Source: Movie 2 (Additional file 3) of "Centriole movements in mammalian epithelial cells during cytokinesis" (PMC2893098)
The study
The authors film fluorescently labelled centrioles in living human and mouse epithelial cell lines during cytokinesis, and ask whether centriole position has a role in abscission, the final separation of the two daughter cells.

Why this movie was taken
It is the representative movie for the human mammary epithelial line MCF 10A, with no drug treatment. Cells were transiently transfected with two constructs and imaged about 48 h later. Green is centrin1-EGFP, which marks centrioles; red is α-Tubulin-mCherry, which marks microtubules; grey is the DIC transmitted-light image, used to follow the cell outline and nuclear envelope. Single panel, overlay of all three. The stacks had about 10 optical sections of 1 µm; how they were combined for display is not stated. One frame every 10 min, 16 frames, printed clock 0 to about 2 h 30 min; time zero is the start of the clip. Scale bar 7.5 µm.

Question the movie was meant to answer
Where are the centrioles in each daughter cell over time, how do they move, if at all, and what happens to the microtubules between the daughters?

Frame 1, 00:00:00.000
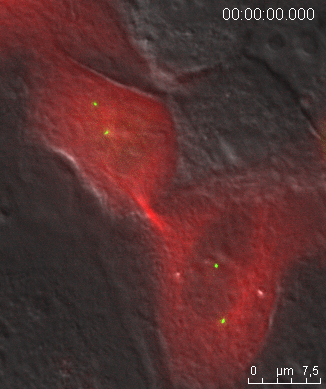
These are two sister mammary epithelial cells late in cytokinesis: the furrow has closed, and only an intercellular bridge still joins them. The bridge is packed with antiparallel microtubules left from the central spindle. In other work, abscission follows when these microtubules are severed and ESCRT-III cuts the membrane beside the midbody. Each daughter inherits one centrosome with two centrioles, which disengage around mitotic exit and can then separate. Studies in HeLa cells reported centrosomes travelling to the bridge before abscission and proposed that they help license the cut [PMC8933627]. This movie tests whether such a visit occurs in MCF 10A.

At the start, the bridge is intact, as its dense α-tubulin bundle runs continuously between the sisters and fans into the upper cell. The lower daughter has flattened out, with an oval region excluding tubulin, probably its re-formed nucleus. The upper daughter seems to lag: its tubulin signal still largely hides any nucleus, as it would in a thicker cell. Each cell carries two centrin1 spots that have already split, about 3 µm apart in the upper cell and 6 µm in the lower (projected distances). None is at the bridge; the nearest in each cell lies roughly 9–10 µm away. Centrin marks both centrioles alike, so mother and daughter cannot be told apart here. Whether either approaches the bridge before its microtubules disappear is the thing to follow.

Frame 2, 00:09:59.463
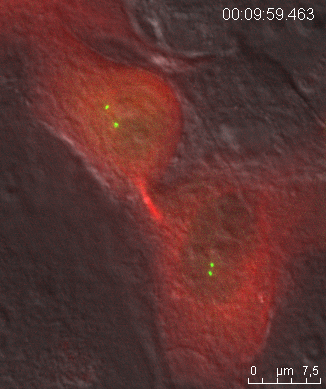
The centrioles are mobile, but they move toward each other rather than to the bridge. In the lower daughter the pair closes from about 6 µm to 1 µm. If each spot went to the nearest new position, both moved relative to their nucleus: the one nearer the bridge by about 2 µm, away from it, and the far one by about 3.5 µm, at least 0.35 µm/min. In other cells in early G1, the mother stays near the cell centre while the daughter roams, but with both moving here, neither can be named. Dynein pulling along microtubules, or a linker re-forming between the two, could drive the closure. The upper pair narrows from 3 to 2 µm, with part of that shift probably due to the cell body rounding up.

The bridge is still intact: its α-tubulin bundle remains continuous, now slimmer and with less of a fan into the upper cell, suggesting compaction or stretching as the sisters reshape. The nearest centrioles remain about 9–10 µm from its middle, although a brief visit between frames would be missed.

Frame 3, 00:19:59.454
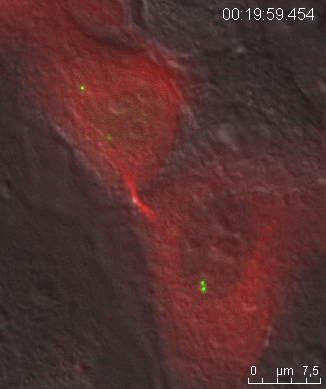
The two sisters now handle their centrioles differently. In the upper daughter the pair separates from about 2 to 6 µm, reversing its earlier narrowing, so the centrioles are no longer held together. One moves about 3 µm, ending nearly 13 µm from the bridge; the other moves about 1.5 µm toward it but stays roughly 7 µm from its middle. They lie along the same side of what looks like the re-formed nucleus, with nucleolus-like bodies inside. This cell is probably flattening, as its nucleus now stands out from the tubulin signal; that could spread the pair passively, with motor pulling on their microtubules adding to it. The dimmer spot may lie deeper, so brightness does not identify the mother.

The lower pair stays under 1 µm apart and shifts together about 2 µm to the far side of its nucleus, now about 11 µm from the bridge, as if re-linked.

The bridge's α-tubulin remains continuous but bends at a narrow, refractile point, possibly the midbody, probably as the sisters' pull on it changes. No microtubule break is visible yet.

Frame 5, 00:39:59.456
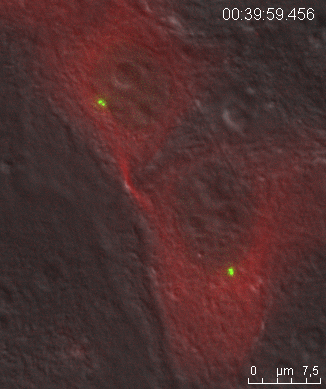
The upper daughter now gathers its centrioles back together, so the earlier split was transient; other cell types also split and rejoin their centrioles repeatedly in interphase [PMC5918241]. The pair closes steadily from about 6 to 2.6 to under 0.5 µm, meeting at the side of the nucleus. The closure is one-sided: the far centriole travels about 5 µm along the nucleus, while its partner keeps its place beside it. The partner's retreat from roughly 7 to 9 µm from the bridge matches the nucleus, which itself moves about 2 µm away from the bridge as the cell spreads. Spreading can carry one centriole with the nucleus but would not bring the other in, so dynein-driven pulling and a re-forming linker are likelier causes of pairing, though neither is visible here.

The lower pair stays together, becoming barely resolvable, and settles just outside the far pole of its nucleus, now about 14 µm from the bridge. Both sisters thus have a compact, perinuclear centrosome.

The bridge's α-tubulin is still continuous through the refractile bend. It fades faster than the cytoplasm, from nearly twice to about 1.3 times as bright as the lower cell's cytoplasm, so bleaching alone does not explain it; the bundle is probably thinning, although focus could contribute. Pairing therefore precedes any visible break, without a recorded visit to the bridge.

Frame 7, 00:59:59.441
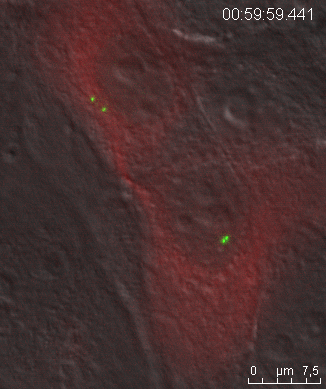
One upper centriole makes the closest approach to the bridge so far, then retreats. By clock 00:49:59 the upper pair has split to about 3.6 µm: one centriole stays beside the nucleus while the other enters the tapering cytoplasm that leads into the bridge, about 4.4 µm from the refractile bend. Ten minutes later it is back near its partner, 1.5 µm apart and about 7.5 µm from the bend. Motors acting along the microtubules that converge on the bridge could carry it both ways, but the bridge's α-tubulin stays continuous, so this approach triggers no immediate visible break.

The lower pair moves together about 4 µm, loosens to about 0.9 µm, then tightens to 0.5 µm. It now overlies or underlies the nucleus, still nearly 12 µm from the bridge.

The pairing I described as settled was therefore temporary in the upper daughter, and the lower pair's position was too; any linker is probably weak or intermittent.

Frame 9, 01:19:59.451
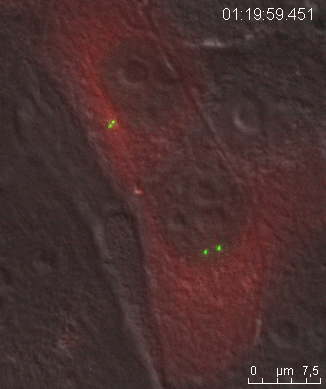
The bridge may now be losing its microtubules. At clock 01:09:59 a concentrated α-tubulin strand still crosses it; ten minutes later tubulin tapers from the upper daughter toward a compact refractile body, with only a weak band beyond. The body itself holds a small α-tubulin focus, which supports its being the midbody, where dense microtubule overlap can outlast the arms. Severing or disassembly beside the midbody would produce this, but a focus shift could also hide a thin strand. Membrane separation cannot be judged yet.

No centriole is recorded at the bridge as this happens. The upper pair first splits to about 4.4 µm, its nearer member about 6–7 µm from the bridge, then closes to 0.6 µm beside the nucleus, about 7.5 µm away. Most of that closure comes from the far centriole, which travels roughly 4.5 µm, as dynein-driven pulling could explain. The lower pair holds at 0.5 µm, then loosens to about 1.5 µm near the far nuclear edge, more than 9 µm from the bridge. The earlier close approach preceded this change by 30 minutes, which argues against an immediate trigger but not a delayed effect. The sister nuclei have begun to draw together, from about 16 to 14.4 µm between centres over the last 20 minutes, so the pull on the bridge may be easing.

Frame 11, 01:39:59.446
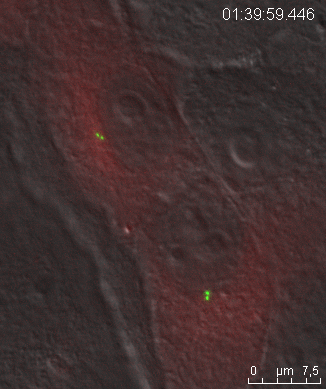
The bridge microtubules now look lost rather than hidden. No dense α-tubulin strand enters the refractile body, probably the midbody, from either daughter in the two newest frames, although the body stays sharp and keeps its own small α-tubulin focus, so the loss affects the arms on either side of it. In the upper daughter the concentrated tubulin ends beside the nucleus, leaving a weak, diffuse signal toward the bridge. Disassembly or severing would explain this, which strengthens the earlier reading, though the tubulin signal is dimmer overall and a few thin microtubules could persist. Membrane abscission remains unresolved; in HeLa cells the membrane is cut later than the microtubules, in a separate step [PMC10908825].

The centrioles stay away. The upper pair, about 0.5 µm apart, slides along its nucleus from 7.5 to 10 µm from the midbody within ten minutes, then holds there. If its microtubules had been anchored in the bridge, their release could free it to recentre, but that is a guess. The lower pair moves just beyond its nucleus and tightens from about 1.5 to 1.2 to 0.5 µm, remaining about 11 µm away. Both centrosomes are thus compact, as they have been briefly before.

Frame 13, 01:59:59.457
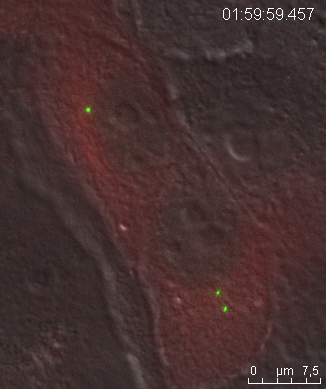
The sisters continue with no visible bridge microtubules, and their centrosomes lie farther from the former bridge than they did twenty minutes earlier, though no farther than at some times while it was intact. In the upper daughter the pair slides about 2.5 µm along its nucleus by clock 01:49:59, to roughly 12.5 µm from the probable midbody, and stays near there. Its centrioles loosen to about 1 µm, then appear as one spot; they probably overlap, although one could lie outside the imaged depth. The lower pair stays tight, then splits to 1.8 µm, its nearer member about 12 µm from the midbody. Renewed splitting after the bridge array is gone suggests that loose pairing belongs to early G1 rather than to preparing the cut.

α-tubulin near the midbody is diffuse, without a strand entering it, which supports lasting loss. The refractile body persists at the cell margin and still holds a small α-tubulin focus, as a midbody remnant would, but membrane separation is still unresolved. Both nuclei show a faint centrin1 haze, probably unincorporated reporter, supporting their earlier identification.

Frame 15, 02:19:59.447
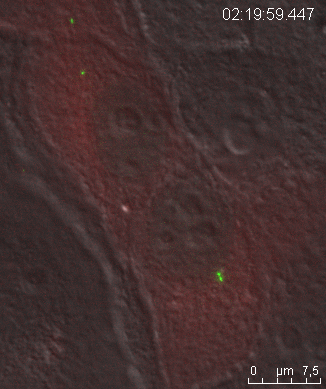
The upper daughter now splits its centrosome abruptly and sends both centrioles away from the former bridge. At clock 02:09:59 they are still barely resolved beside the nucleus, about 11.5 µm from the probable midbody, so the earlier single spot was most likely an overlapping pair. Ten minutes later they are about 5.5 µm apart, near and beyond the nucleus's far end, roughly 15 and 20 µm from the midbody. The leading one has covered about 10 µm, near 1 µm/min, while the nucleus barely moved, so microtubule motors probably carry them, assuming both belong to this cell. My guess that release from the bridge lets this pair recentre looks weak.

The lower pair does the opposite, closing from 1.8 to 0.7 to 0.6 µm at its nuclear edge, still about 12 µm from the midbody. No α-tubulin strand reappears. The refractile body shifts about 2 µm toward the upper daughter as the nuclei draw nearer, as a surface remnant could; membrane abscission remains unproven.

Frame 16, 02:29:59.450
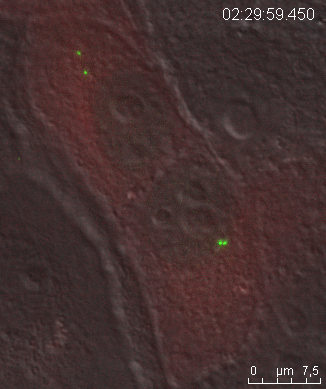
The upper daughter draws its centrosome back together, now without any visible bridge microtubules. The pair closes from about 5.5 to 2.2 µm, mostly because the centriole beyond the nucleus returns between 4 and 5 µm toward it, while its partner moves only about 1 µm. This return supports both belonging to the same cell, and such one-sided closure, as in earlier pairings, fits dynein-driven pulling better than whole-cell drift. They remain roughly 14 and 16 µm from the probable midbody.

The lower pair stays about 0.5 µm apart and moves together about 2 µm relative to its nucleus, now overlapping the nuclear edge in projection. The sister nuclei now lie about 11.5 µm apart.

The refractile body loses its compact brightness and its α-tubulin focus weakens, without a clear change of place; remodelling or internalisation could do this, but so could focus. No α-tubulin strand reappears. Across the recording, bridge microtubules are lost without any centriole seen at the midbody. That argues against a sustained visit being required, although ten-minute sampling could miss a brief one, and membrane abscission was never resolved.

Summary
Two MCF 10A sisters finish cytokinesis joined by a bridge of antiparallel microtubules, each carrying one centrosome of two centrioles. In other work, microtubule severing and ESCRT-III complete the cut. α-tubulin runs continuously through this bridge from 0:00 to about 1:10, but fades faster than the cytoplasm over the first 40 minutes, so the bundle probably thins before it breaks. By 1:20 it tapers to a refractile body, probably the midbody, and by 1:30–1:40 no dense strand enters from either side, although the body keeps a small α-tubulin focus.

The centrioles split and re-pair throughout. The upper pair opens to 6 µm at 0:20, joins by 0:40, sends one centriole within about 4.5 µm of the bend at 0:50, and pulls it back by 1:00. After bridge-microtubule loss this pair moves away, splits to 5.5 µm at 2:20 and narrows to 2.2 µm at 2:30. In the upper cell, closures at 0:40, 1:20 and 2:30 are mostly one-sided: one centriole travels 4–5 µm while its partner moves little relative to the nucleus. The lower pair closes from 6 to 1 µm by 0:10, then stays within about 2 µm near its nucleus. Dynein pulling and an intermittent linker probably explain these movements; neither is visible. Transient splitting and rejoining is also known from other interphase cells [PMC5918241].

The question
This movie answers it partly. Centriole positions are clear: they stay mostly beside or over the nuclei, and none is recorded at the midbody. The closest approach, about 4.5 µm in projection at 0:50, ends with retreat while bridge α-tubulin is still continuous (1:00). The pairs move independently, by splitting, closing and sliding along the nucleus. The bridge microtubules disappear between about 1:10 and 1:40, with the centrioles more than 7 µm away at 1:20. A sustained visit therefore seems unnecessary for their loss in this cell pair. A visit between frames, or a delayed effect of the 0:50 approach, remains possible. Fading tubulin could hide a few microtubules, and membrane abscission is unresolved; in HeLa cells it comes later than the microtubule cut [PMC10908825].

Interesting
The sisters differ in centriole mobility: the upper pair roams and splits widely, whereas the lower stays compact after 0:10. The difference is clear here, but its cause is a guess: inherited centriole age, cell shape or neighbours. Filming many sister pairs with a mother-centriole marker such as ninein or cenexin would test age.

The refractile body and its α-tubulin focus outlast the bridge microtubules by roughly an hour, then lose their compact brightness by 2:30. It may be a midbody remnant retained at the surface and remodelled or internalised; I am fairly sure of its identity, less of its fate, since focus could dim it too. MKLP1 or CEP55 with a membrane marker would test this, and photobleaching one sister would show when cytoplasmic continuity ends.

The sister nuclei draw together, from about 16 µm between centres until 0:50 to 14.4 µm at 1:20 and about 11.5 µm at 2:30. The approach starts while the bridge array is still continuous, so losing that array is not what starts it. The sisters may be settling against each other through new junctions, or neighbours may be squeezing them. In other work, falling bridge tension favours abscission [PMC9730121], so the approach might help release the bridge. The movement is fairly certain, its cause and effect are not. E-cadherin imaging and its depletion, with laser cutting to read bridge tension, would help separate these.

